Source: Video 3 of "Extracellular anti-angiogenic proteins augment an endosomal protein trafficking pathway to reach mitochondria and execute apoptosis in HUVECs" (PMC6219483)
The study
The authors work with human umbilical vein endothelial cells (HUVECs) in culture and ask how extracellular anti-angiogenic proteins that are taken up by endocytosis get to mitochondria, using live confocal and super-resolution imaging and isolated organelles.

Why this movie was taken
It is part of the basic description of late endosomes and mitochondria in living cells; no added protein treatment is mentioned for it. Most likely green is Rab7-GFP, a late endosome marker delivered by baculovirus, and red is MitoTracker, a dye for mitochondria. Single panel, small cropped field, spinning disk confocal at 37 °C, one image every 15 s. The printed clock (min:s) runs from 00:00 to 11:15. The white bar is a scale bar; its length is not given for this file.

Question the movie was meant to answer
How do late endosomes and mitochondria move and lie relative to each other over about 11 min, and does any spatial relation between them change with time?

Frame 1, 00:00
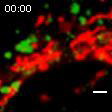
This is a small region of a living endothelial cell in which two organelle systems share the same crowded cytoplasm. Rab7, probably the GFP-tagged marker here, sits on late endosomes, which carry endocytosed cargo toward lysosomes; through its effectors it recruits dynein or kinesin, so these endosomes run along microtubules, pause, fuse and divide. MitoTracker loads into mitochondria, which also move on microtubules, fuse and split, but usually more slowly when networked. In other cells, Rab7 GTP hydrolysis ends lysosome-mitochondrion contacts that mark fission sites (PMC6176412), and late endosomes with the sterol carrier NPC2 meet mitochondria, some in kiss-and-run fashion (PMC8076251). The movie asks whether untreated late endosomes merely pass mitochondria or stay beside them, a possible route for endocytosed proteins.

At the start, the mitochondria form a dense, branched mass with looped portions and a few separate short pieces. Late endosomes range from small, isolated puncta to a large irregular body, either one enlarged endosome or a cluster too tight to resolve. This body lies along the mitochondrial mass, mostly separated by a thin gap, with a small mitochondrial piece against its inner side. Two other endosomes abut a mitochondrial strand further along, with slight signal overlap. At this resolution, overlap shows proximity, not membrane contact, and one frame cannot say whether it lasts.

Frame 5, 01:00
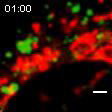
Some late endosomes keep their mitochondrial neighbours while both organelles move a little. One small Rab7 endosome has a mitochondrial fragment at its edge; the fragments around it rearrange until 00:30, then one stays beside it to 01:00. That could reflect tethering, though two slow neighbours in crowded cytoplasm would look the same. The large Rab7 body changes outline without shrinking and keeps the mitochondrial piece on its inner side. The paired endosomes stay on their strand, with a clear gain in overlap by 00:15 that holds while overall Rab7 signal is steady.

Mitochondria remodel faster than these associations change. The main mass extends a tip to a small endosome by 00:15; at 00:30 a separate piece lies beyond a shortened tip, consistent with fission or with pulling by a motor. By 00:45 that piece is gone from there, and a bright fragment appears nearer the neighbouring network. It could be the same piece transported or another entering focus; 15 s sampling cannot decide. Another short mitochondrion changes shape and approaches the large endosomal body, while the endosome near the former tip dims, probably by leaving focus.

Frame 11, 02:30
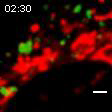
Most late endosomes keep their mitochondrial neighbours, while one probably makes a fast run. At 01:15 Rab7 signal falls across the whole field in one frame while the mitochondria barely change, so this is a change in the imaging of the Rab7 channel rather than in the cell. The dim rim and side arm of the large Rab7 body vanish with it, which makes the body look smaller and rounder and opens a thin gap beside its inner mitochondrial piece. The piece hardly moves, so the gap is not evidence of separation. The paired endosomes remain on their strand.

Rab7 puncta beside the looped mitochondria barely shift until 02:00. At 02:15 an elongated endosome appears there, and at 02:30 a compact one lies almost a scale bar away, in the gap between the two mitochondrial masses. If it is the same organelle, this pause-then-run pattern fits motor transport on a microtubule.

Mitochondria also change shape. The short mitochondrion beside the large Rab7 body extends a thin tail toward it at 02:00, then is compact by 02:15; retraction is likeliest, though fission or a tail leaving focus is possible. Elsewhere, a mitochondrial piece comes alongside a late endosome by 02:15 and is still there at 02:30, a new association.

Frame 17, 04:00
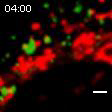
Late endosomes move closer to their mitochondrial neighbours, and one probably runs again before stopping. The Rab7 endosome in the gap between the mitochondrial masses seems to travel toward the large Rab7 body at 02:45 and 03:00, about a scale bar in all, then stays near it from 03:15. Another endosome fills its old place by 03:00, so a new arrival entering focus is also possible. Near its stopping place it carries both signals: perhaps a small mitochondrial piece attached or stacked in depth, perhaps engulfed mitochondrial material or endosomal autofluorescence. Simple channel bleed-through is unlikely to explain it all, because at 03:15 an endosome of equal Rab7 brightness carries only about a third as much of the mitochondrial signal. A lone endosome away from any visible mitochondrion also carries both, so the double signal need not mean contact.

The large body divides into lobes from 03:30, favouring a cluster of endosomes over one vesicle, but a single deforming endosome is not excluded. The body shifts toward its inner mitochondrial piece, narrowing their gap by 03:00, and the two remain together, as tethering would allow. Beside the distant strand, one endosome increasingly overlaps a mitochondrial tip from 03:15. The paired endosomes persist on theirs.

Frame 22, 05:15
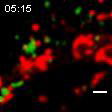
Late endosomes are still changing shape and travelling beside mitochondria. On the mitochondrial strand, one of the paired Rab7 endosomes lengthens and narrows from 04:15 to 04:45, pointing away from its partner. At 05:15 it is a narrow tubule a little under a scale bar long, and it lies about half a scale bar farther out, clear of its partner but with its near end still by a mitochondrial tip. Motors pulling its membrane along a microtubule would explain the stretching; the last jump coincides with a focus shift and is less certain. In the gap between the mitochondrial masses, another endosome pauses until 04:30, then moves most of a scale bar to the mass beside the large Rab7 body by 05:00.

The abrupt mitochondrial change at 05:15 is probably a focus shift, not remodelling: the rounded mass resolves into a curved mitochondrion around a short piece, while mitochondria in the dark area brighten and others fade together. The bridge between the two lobes of the mass beside the large Rab7 body narrows in the same frame. The overlap I noted at 04:00 near the distant strand also resolves into neighbours, so it was probably partly stacking in depth.

The large body and its inner mitochondrial piece stay adjacent across that shift, which strengthens the case for a lasting association.

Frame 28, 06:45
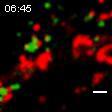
Late endosomes keep arriving at mitochondria while the older pairings persist. In the gap between the mitochondrial masses, a small Rab7 endosome moves at 06:30 and 06:45 toward the mass beside the large Rab7 body, ending at a mitochondrial tip. This is close to where another run ended at 05:00, so both may follow the same microtubule, though 15 s sampling cannot confirm either endosome's identity.

The large body loses a small Rab7 bud: joined by a thin neck at 05:15, it is separate at 05:30 and gone by 05:45. Endosome fission fits, but a neighbour leaving focus could look similar. The body keeps its mitochondrial piece pressed against it throughout.

The Rab7 tubule shortens and thickens toward its base, so its extension was reversible. Near the distant strand, one endosome brightens under a mitochondrion from 06:00, probably entering focus, and a separate elongated one disappears only at 06:45.

The bridge between the mass's two lobes fades, from either thinning or focus.

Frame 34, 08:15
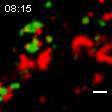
A large Rab7 compartment appears beside one mitochondrion and settles against another, making the clearest change of partner so far. At 07:00 it brightens where the small endosome has sat beside a mitochondrial fragment since the start. It sends a narrow tail toward the short mitochondrion beyond the large Rab7 body at 07:15, lies across it by 07:30, over a scale bar away, and spreads into a lobed arc by 07:45. The fragment stays behind without its endosome, so a pairing that lasted about 7 min has ended. Motors pulling the compartment along a microtubule, then tethering or a track end stopping it, would fit. Its Rab7 area grows about fourfold in 45 s, so the small endosome alone cannot account for it; entry from another depth, clustering or fusion probably contributes. The short mitochondrion shifts slightly toward the older body as the arc arrives, perhaps pushed or pulled, and remains nestled against the arc.

Associations can also loosen elsewhere: the elongated endosome touching a mitochondrial piece near the distant strand rounds up and separates by 08:15, and the small one at the mass's tip moves off from about 07:45. The original large body and the paired endosomes keep their partners.

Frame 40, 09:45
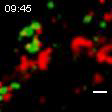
The newly arrived Rab7 arc holds its position against the short mitochondrion while its own membranes rearrange. From about 09:00 a notch deepens between its end lobe and the rest, favouring a cluster of endosomes or one being pulled apart; separation is not resolved. The mitochondrion stays tucked beneath the end lobe, and the older body keeps its inner mitochondrial piece.

A long-stationary endosome leaves. The endosome carrying both signals, parked beside the large body since 03:15, fades sharply and shifts slightly toward the mass at 08:30, and is gone by 08:45. Its two signals go together, fitting one carrier that leaves focus or runs off between frames; a mitochondrion merely stacked in depth should have stayed behind, unless focus took both.

Near the distant strand, the endosome that had separated from its mitochondrial piece elongates toward it and touches it again by 09:45, so that loosening was temporary. The mitochondrial mass keeps a thin, dim bridge between its lobes, with a faint Rab7 spot beside it; the bridge flickers but no lasting break appears, so neither fission nor reconnection is shown. The paired endosomes stay on their strand. Most mitochondria dim slowly, probably by dye fading or defocus, so apparent thinning is weak evidence of remodelling.

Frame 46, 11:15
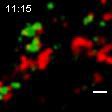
Late endosomes mostly hold their places beside mitochondria at the end, while their membranes keep rearranging. The Rab7 arc draws its tail into a bead between 10:00 and 10:30, and the neck to the bead fades from 10:45. Fission of a pulled tubule fits, but the neck almost vanishes at 11:00 and faint signal is back at 11:15, so complete separation is not shown. The arc becomes shorter and thicker with little change in area, which suggests its membrane rearranged rather than grew. Its end lobe stays against the short mitochondrion, which dims and flattens, perhaps by dye fading, tilting or leaving focus. The older body keeps its mitochondrial piece, which also dims.

The endosome that regained its mitochondrial piece at 09:45 lengthens along it from about 11:00. By 11:15 it has two lobes, one overlapping the piece, consistent with a broader contact or with stacking in depth.

Over 11 min, several associations outlasted large changes in shape, while others formed, ended, or loosened and returned. That favours repeated or tethered proximity over simple passing, but confinement in crowded cytoplasm could contribute. The movie shows neither membrane contact nor cargo transfer.

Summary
Late endosomes, probably marked by Rab7-GFP, and mitochondria both move on microtubules, where motors, tethers and crowding set how long they stay together. The large Rab7 body keeps a mitochondrial piece at its side from 00:00 to 11:15 while it lobes and probably buds (05:15–05:45). Endosomes on the strand also stay close to mitochondria, and one stretches into a tubule by 05:15 that later shortens. Smaller endosomes pause and probably run through the gap between mitochondrial masses around 02:30–03:00, 04:30–05:00 and 06:30–06:45; one parks beside the large body from 03:15 and is gone by 08:45. At 07:00 a second large Rab7 compartment brightens where a small endosome had sat beside a mitochondrial fragment; by 07:45 it has settled against a short mitochondrion, where it remains, and the fragment is left alone. Another endosome leaves its mitochondrial piece by 08:15, touches it again by 09:45 and overlaps it by 11:15. Imaging changes limit the reading: Rab7 signal drops field-wide at 01:15, making the large body look compact; focus shifts at 05:15; and mean MitoTracker signal falls by more than half, probably from dye fading as well as focus. The thinning mitochondrial bridge is affected by the last two, and it stays visible to the end.

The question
The movie answers partly. Late endosomes and mitochondria often lie side by side, and their relation does change: some pairs persist, others form, end, or loosen and return. The large Rab7 body with its mitochondrial piece shows persistence (00:00, 02:30, 05:15, 08:15, 11:15). The arc shows a new association (absent at 05:15, present from 07:30), and the fragment beside which it appeared shows an ended one. The endosome that separates by 08:15 and overlaps its piece at 11:15 shows reversibility. Small endosomes make longer excursions than most mitochondria here, which mainly reshape in place. Against randomly displaced copies of the Rab7 pattern, endosomes lie no closer to mitochondria than expected at the start and somewhat closer late, by about 1.5–2 standard deviations in most late frames. A few large bodies in one small, dimming field could produce this, so a general increase in proximity is not established. The movie cannot resolve membrane contact, tethering or protein transfer.

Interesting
1. A late endosome may have changed mitochondrial partner at 07:00–07:45. It brightens beside one fragment, moves over a scale bar to another mitochondrion and grows about fourfold in area. I am fairly sure of the move, less that the original small endosome is part of it. Imaging every 1–2 s in z-stacks with photoactivatable Rab7 would show whether it is one carrier, a cluster or a fusion.

2. Some Rab7 endosomes carry signal in the MitoTracker channel: the parked gap endosome until 08:15, a lone endosome away from visible mitochondria early on, and lobes of the large body. At 03:15 the gap endosome has about three times the signal of an equally bright Rab7 endosome, so simple bleed-through is unlikely. Engulfed mitochondrial material, mitochondria-derived vesicles, autofluorescence or, where a mitochondrion is near, stacking remain; confidence in any one is low. Unlabelled and single-label controls, a matrix-targeted mt-Keima reporter and correlative electron microscopy would separate these.

3. The strand endosome's tubule shortens by about a third from 05:15 to 06:45 as its far end retracts and its near end stays by a mitochondrial tip, suggesting a pulled membrane with a held base. I am fairly sure of the shape change, less of anchoring. Labelled microtubules, brief nocodazole and dynein or kinesin inhibition would test this.

